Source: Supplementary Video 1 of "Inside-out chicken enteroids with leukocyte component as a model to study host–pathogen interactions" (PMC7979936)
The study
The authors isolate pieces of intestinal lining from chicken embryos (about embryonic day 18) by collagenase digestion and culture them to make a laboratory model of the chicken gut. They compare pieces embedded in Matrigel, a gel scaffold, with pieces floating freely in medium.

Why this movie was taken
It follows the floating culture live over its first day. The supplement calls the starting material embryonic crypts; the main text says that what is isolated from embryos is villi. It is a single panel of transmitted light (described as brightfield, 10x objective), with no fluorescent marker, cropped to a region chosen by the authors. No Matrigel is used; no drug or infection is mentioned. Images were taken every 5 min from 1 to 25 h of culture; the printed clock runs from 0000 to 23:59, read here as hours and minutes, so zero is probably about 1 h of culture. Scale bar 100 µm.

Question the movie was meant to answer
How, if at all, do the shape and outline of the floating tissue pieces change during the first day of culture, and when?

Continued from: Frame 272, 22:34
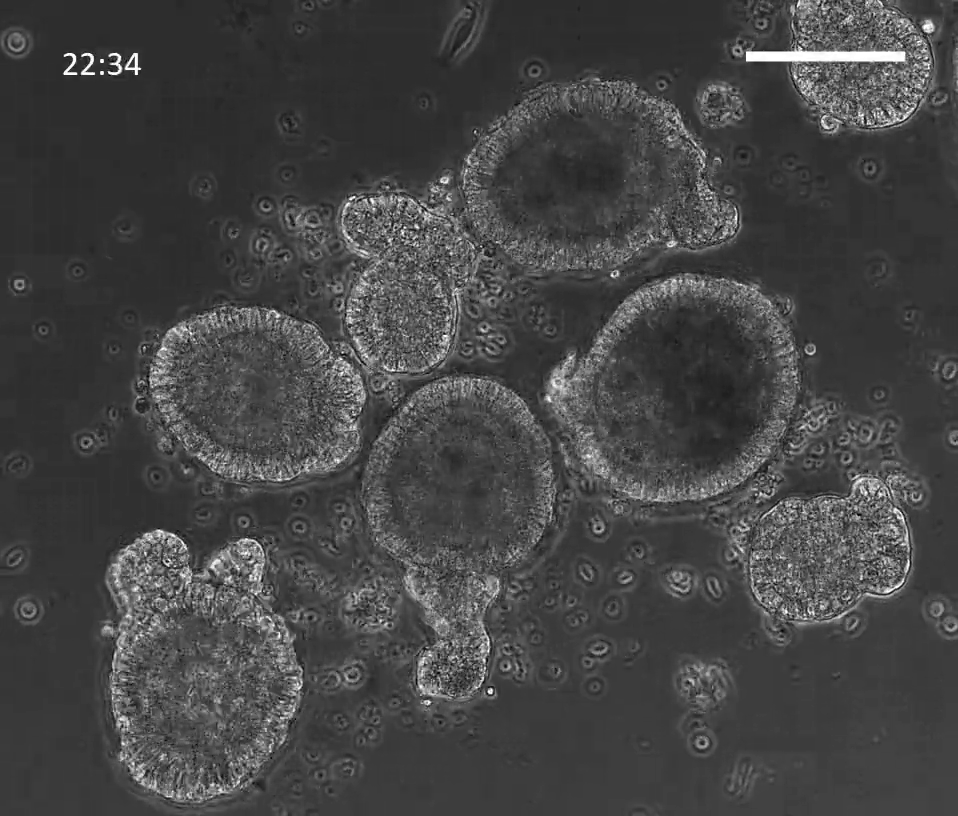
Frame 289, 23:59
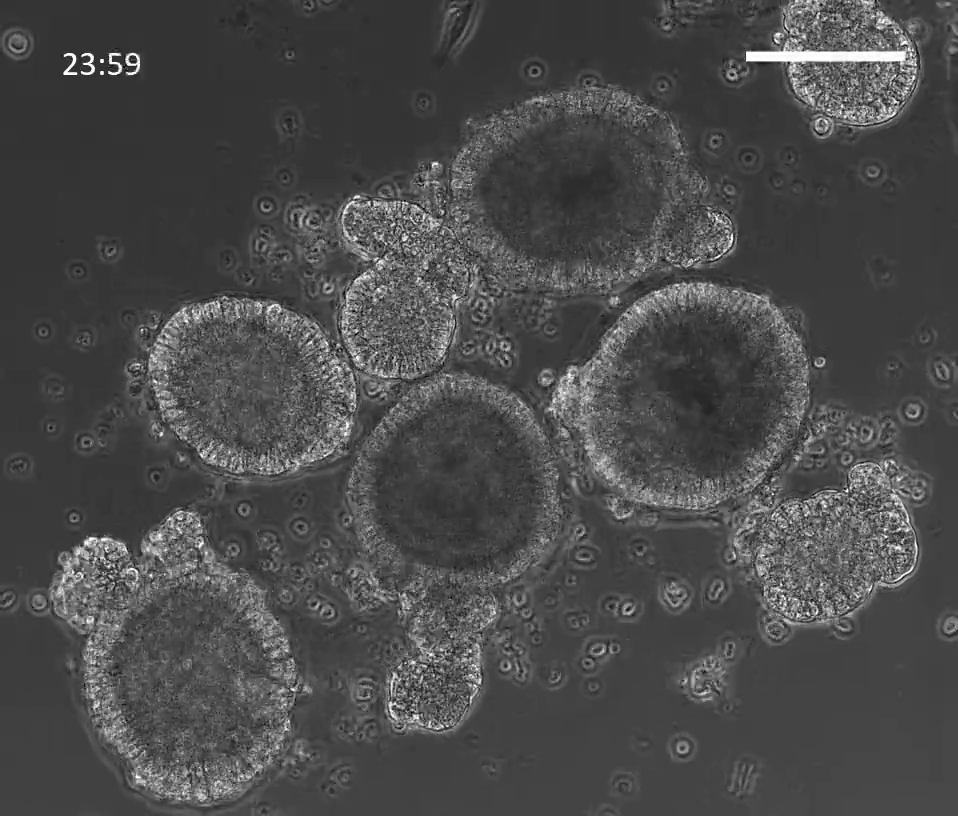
At the end of the first day, most large fragments are rounded epithelial bodies with smaller attached lobes, and they still fill and empty. The bell-shaped fragment runs through a whole cycle: it widens from about 120 to 130 µm by 23:14, shrinks to about 118 µm in the five minutes to 23:34, then refills to about 135 µm by 23:44. Its palisade now curves behind both lobes. Repeated refilling suggests a nearly sealed body that still leaks. Rounded cells stand out on the lobes, which may be loosening or may be bulging cell tops seen face-on.

The central fragment widens from about 120 to 133 µm, mostly after 23:19, and its knob moves outward and enlarges as the waist relaxes. Probably fluid pressure reopens the neck, so its earlier tightening was not permanent.

The swollen fragment loses its notch and ends as a smooth oval with a continuous palisade, the best case here for closure. The longest fragment fattens across its short axis while its lobe rounds off. The dark-centred piece shows a fuller arc of rim behind its blunter cone, but its companion becomes ragged with loose cells from about 23:04, so repair remains uneven.

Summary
These embryonic villus fragments are sheets of tall epithelial cells around a core, torn at one end and floating without outside support. At 0000 they are elongated fingers with a clear palisade and ragged bases. One fragment swells slowly from the start and faster from about 02:24, and from 03:44 others compact and draw in their torn ends. Probably the wound edges contract while the epithelium pumps fluid inward. Volume then rises slowly and falls fast, most clearly in the swollen fragment, which collapses at 04:19–04:24, 05:39–05:49 and 06:54–06:59. By 13:24 most large bodies are ovals with lobes or necks at their former torn ends, and by 18:59 deep palisades curve behind some of these lobes. Some lobes become smooth and striped with columnar cells, so they are probably epithelial buds; others look like torn tissue. At 23:59 the formerly swollen fragment is a smooth oval with a continuous palisade, while others keep lobes, a cone or a neck. Loose cells accumulate between the pieces, and the companion of the dark-centred piece becomes ragged, so repair is uneven. Outward-facing apical surfaces are unmarked here, but other work on this floating system reports apical-out epithelium that seals over a lamina propria core (PMC9933378).

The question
Yes, the shape changes: fingers with torn ends become rounder, more enclosed bodies that keep a tall-cell rim and carry smaller lobes. The longest fragment goes from roughly 177 by 99 µm at 0000 to 160 by 130 µm at 23:59, and the swollen one from about 135 by 80 to 131 by 113 µm. Rounding is asynchronous: it is visible in some pieces by 05:29, widespread by 13:24 and most complete at 18:59–23:59, with reversals throughout. Smooth bud-like lobes are clearest on the bell-shaped fragment from about 17:24–18:59. The authors present this movie as budding, and related work describes closure within hours and multiple buds by one day (PMC9933378). Here at least some lobes arise where torn edges curl and draw in, so shape alone cannot separate new growth from remodelled villus. The movie answers outline and timing clearly for these selected pieces. It answers closure only partly, because rotation and focus intervene and one plane cannot prove a seal. It cannot establish polarity, proliferation, or compare with Matrigel.

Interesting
1. The fragments swell and shrink repeatedly, with collapses in the swollen one about 75–80 minutes apart over three cycles. If their apical side faces out, absorptive transport would carry salt and water into the core, with leaks at a pressure threshold releasing it; contraction of core cells could also trigger release. Volume cycling is fairly certain; its mechanism is a guess. Ouabain or transporter inhibitors, a myosin inhibitor, added dextran dye and three-dimensional imaging would test it.

2. The palisade often fades with swelling and deepens with shrinkage, suggesting that pressure stretches cells reversibly. Confidence is moderate, since some swollen bodies kept a clear palisade. Membrane-labelled cell heights during osmotic shifts or micropuncture, with and without a myosin inhibitor, would separate passive tension from contraction.

3. The centres of the longest and central fragments darken relative to the background, the longest from about 10:40 and the central one gradually until about 17:45. Rounding could simply thicken them, or buried core cells could be packing together or dying. Confidence in the darkening is good, in its cause low. Confocal stacks with caspase, viability, mesenchymal and hypoxia markers would distinguish these.

